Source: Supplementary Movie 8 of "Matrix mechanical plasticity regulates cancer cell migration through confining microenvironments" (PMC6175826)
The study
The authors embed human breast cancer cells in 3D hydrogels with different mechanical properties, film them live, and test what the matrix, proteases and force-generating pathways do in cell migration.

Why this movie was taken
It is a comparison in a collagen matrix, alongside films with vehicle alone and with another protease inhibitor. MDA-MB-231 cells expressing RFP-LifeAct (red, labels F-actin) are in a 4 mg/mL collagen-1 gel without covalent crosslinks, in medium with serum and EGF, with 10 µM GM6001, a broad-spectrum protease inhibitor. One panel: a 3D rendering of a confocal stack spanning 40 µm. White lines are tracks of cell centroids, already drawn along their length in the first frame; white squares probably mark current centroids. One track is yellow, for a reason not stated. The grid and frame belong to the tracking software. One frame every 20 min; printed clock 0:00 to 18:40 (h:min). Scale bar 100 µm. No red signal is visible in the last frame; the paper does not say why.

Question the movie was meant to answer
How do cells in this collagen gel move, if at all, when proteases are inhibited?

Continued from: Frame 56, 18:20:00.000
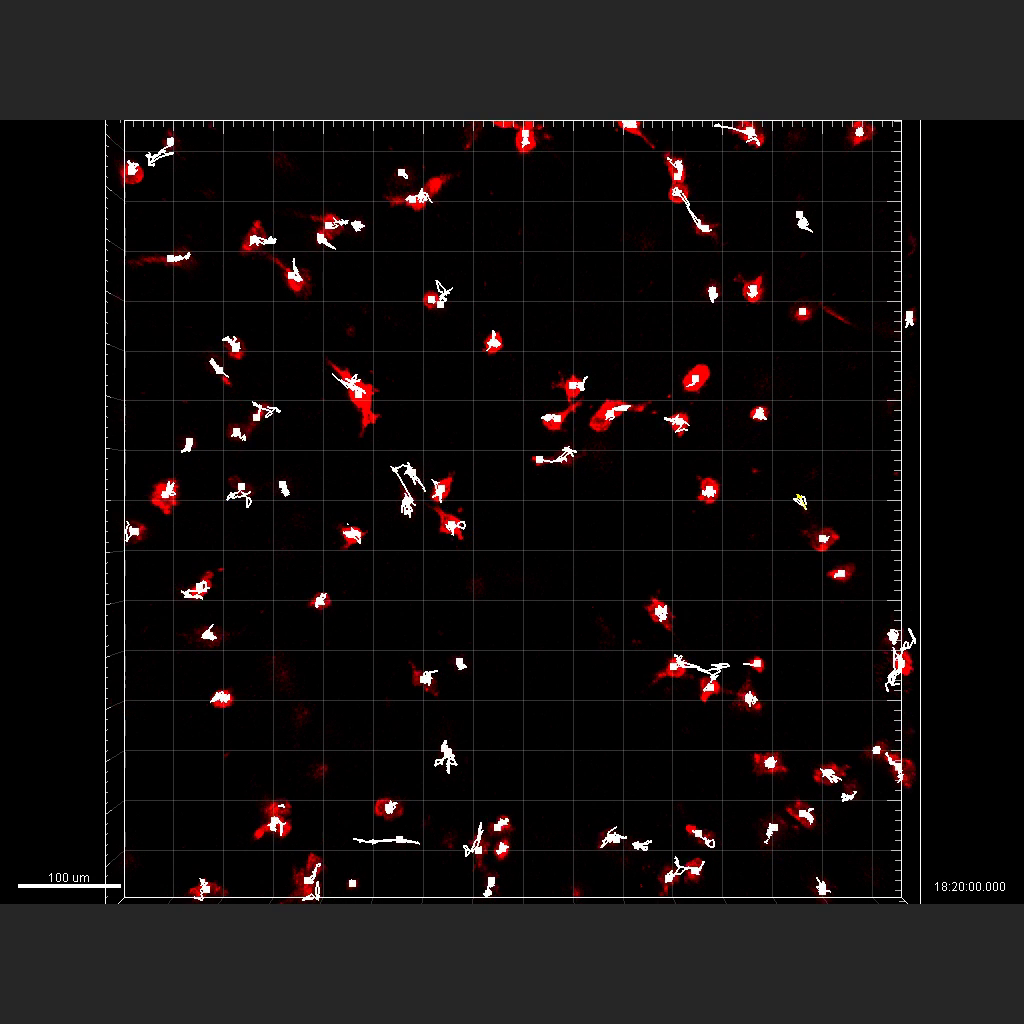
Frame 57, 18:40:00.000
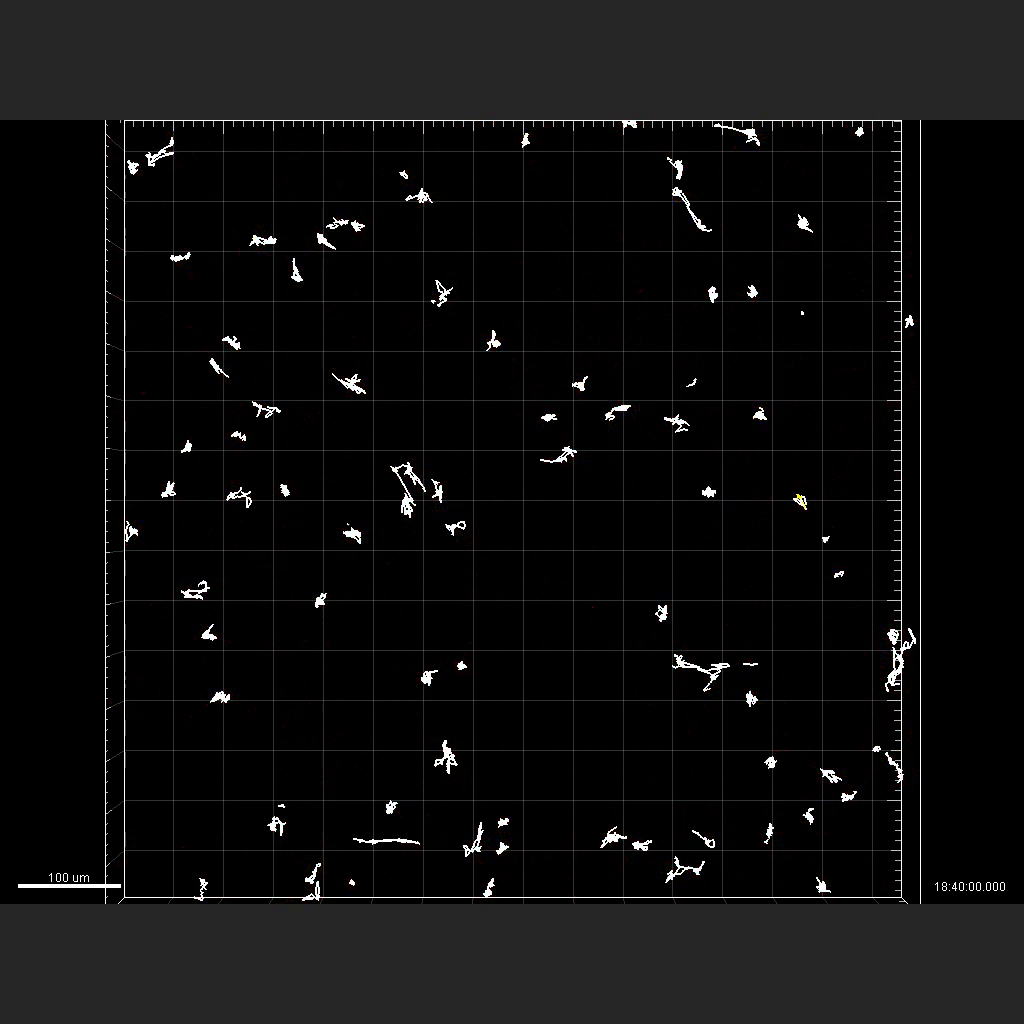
The cells' state at 18:40 cannot be read, because LifeAct signal and current-centroid markers vanish together from every cell, bright or dim. Twenty minutes earlier many cells were bright and still held processes, so simultaneous death or actin loss is unlikely; the vehicle and Marimastat films of the same collagen also end on a blank time point, which points to the recording or export.

The remaining tracks summarise the preceding 18 h: most stay tangled within about 10–30 µm (median about 18 µm), roughly a cell body's width. Of the few reaching 50–65 µm, some include switches between neighbouring cells, but one follows a dim cell that really travelled about 60 µm.

With GM6001 present, then, these cells polarise, extend and contract repeatedly but mostly wander locally. Actin assembly is evidently not what stops them. The vehicle film shows tracks just as tight, again with a median span near 18 µm, so this confinement need not come from protease inhibition. Weak grip on loosely bonded fibres, or pores that cells fail to open even with proteases active, could act in both; nuclear and collagen labels would help separate them.

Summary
In this collagen network, MDA-MB-231 cells need actin assembly to extend a front, adhesion to anchor it, and contraction to bring the nucleus and rear forward. With GM6001 present, the first step keeps working, but for most cells little net transport follows. At 0:00 rounded and spindle-shaped cells coexist; by 1:40 several long processes have retracted while the bodies barely move. From 2:00 to 7:00 cells extend processes of about 30–60 µm, some lasting hours, yet most bodies stay within several micrometres. Between 7:20 and 13:00 several established fronts shorten, thicken or collapse, and new ones form elsewhere, including at former rears. Over the same hours one dim cell migrates about 60 µm along a nearly straight path, so transport is rare rather than impossible. Outgrowth continues to about 18:00, so actin machinery remains active. Retraction without advance probably reflects slipping adhesions, reeling in of loosely bonded fibres, or nuclei held in their pores. LifeAct alone cannot separate these. At 18:40 all signal disappears at once, so cell state there is unreadable.

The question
The movie answers this largely. During protease inhibition most cells wander locally: they polarise, probe and contract, but most tracks stay tangled within about 10–30 µm (median about 18 µm) over 18 h. Comparing 0:00, 4:00, 9:40 and 14:40 shows the same cells changing shape almost in place. A few tracks reach 50–65 µm; at least one follows a moving LifeAct-labelled cell, while others partly reflect switches between neighbours. The paper's vehicle film of this collagen is no freer: its tracks also have a median span near 18 µm, and the Marimastat film is similar. Protease inhibition therefore makes no obvious difference to track span here, and the gel itself, or how these cells grip it, probably sets the confinement. In other collagen gels, soft thin fibres kept MDA-MB-231 cells round and confined even where pores were about cell-sized (PMC6853323). Proof that collagen cleavage was blocked is still missing.

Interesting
One dim cell moves about 35 µm one way by 6:20, then reverses and travels about 60 µm back along the same line by 13:20. A pre-existing or self-made channel could guide it. Confidence is high for the movement, low for the channel. Collagen reflection imaging would test it.

In a small cluster, a thick arm about 45 µm long narrows from about 9:00, and its end, about 16 µm across, is separate by 12:20 and persists to 18:20. It may be a shed cytoplasmic fragment or a cell that squeezed along the arm. A nuclear label would decide.

Some cells stay rounded throughout the readable frames while neighbours repeatedly extend arms. They may occupy tighter pores, adhere poorly or be unhealthy; a viability dye would help.

One cell reuses roughly the same axis: its long process at 0:00 is lost, an arm returns on that side by 9:40, and arms lie at both ends by 14:40. The same cell loses two arms pointing different ways within 20 min, between 8:00 and 8:20. Aligned fibres could guide the regrowth, and a cell-wide contractility pulse, perhaps through RhoA, could cause the collapse, but so could a depth shift. Confidence is low for both mechanisms. Faster imaging with fibre and RhoA reporters, plus ROCK inhibition, would test them.

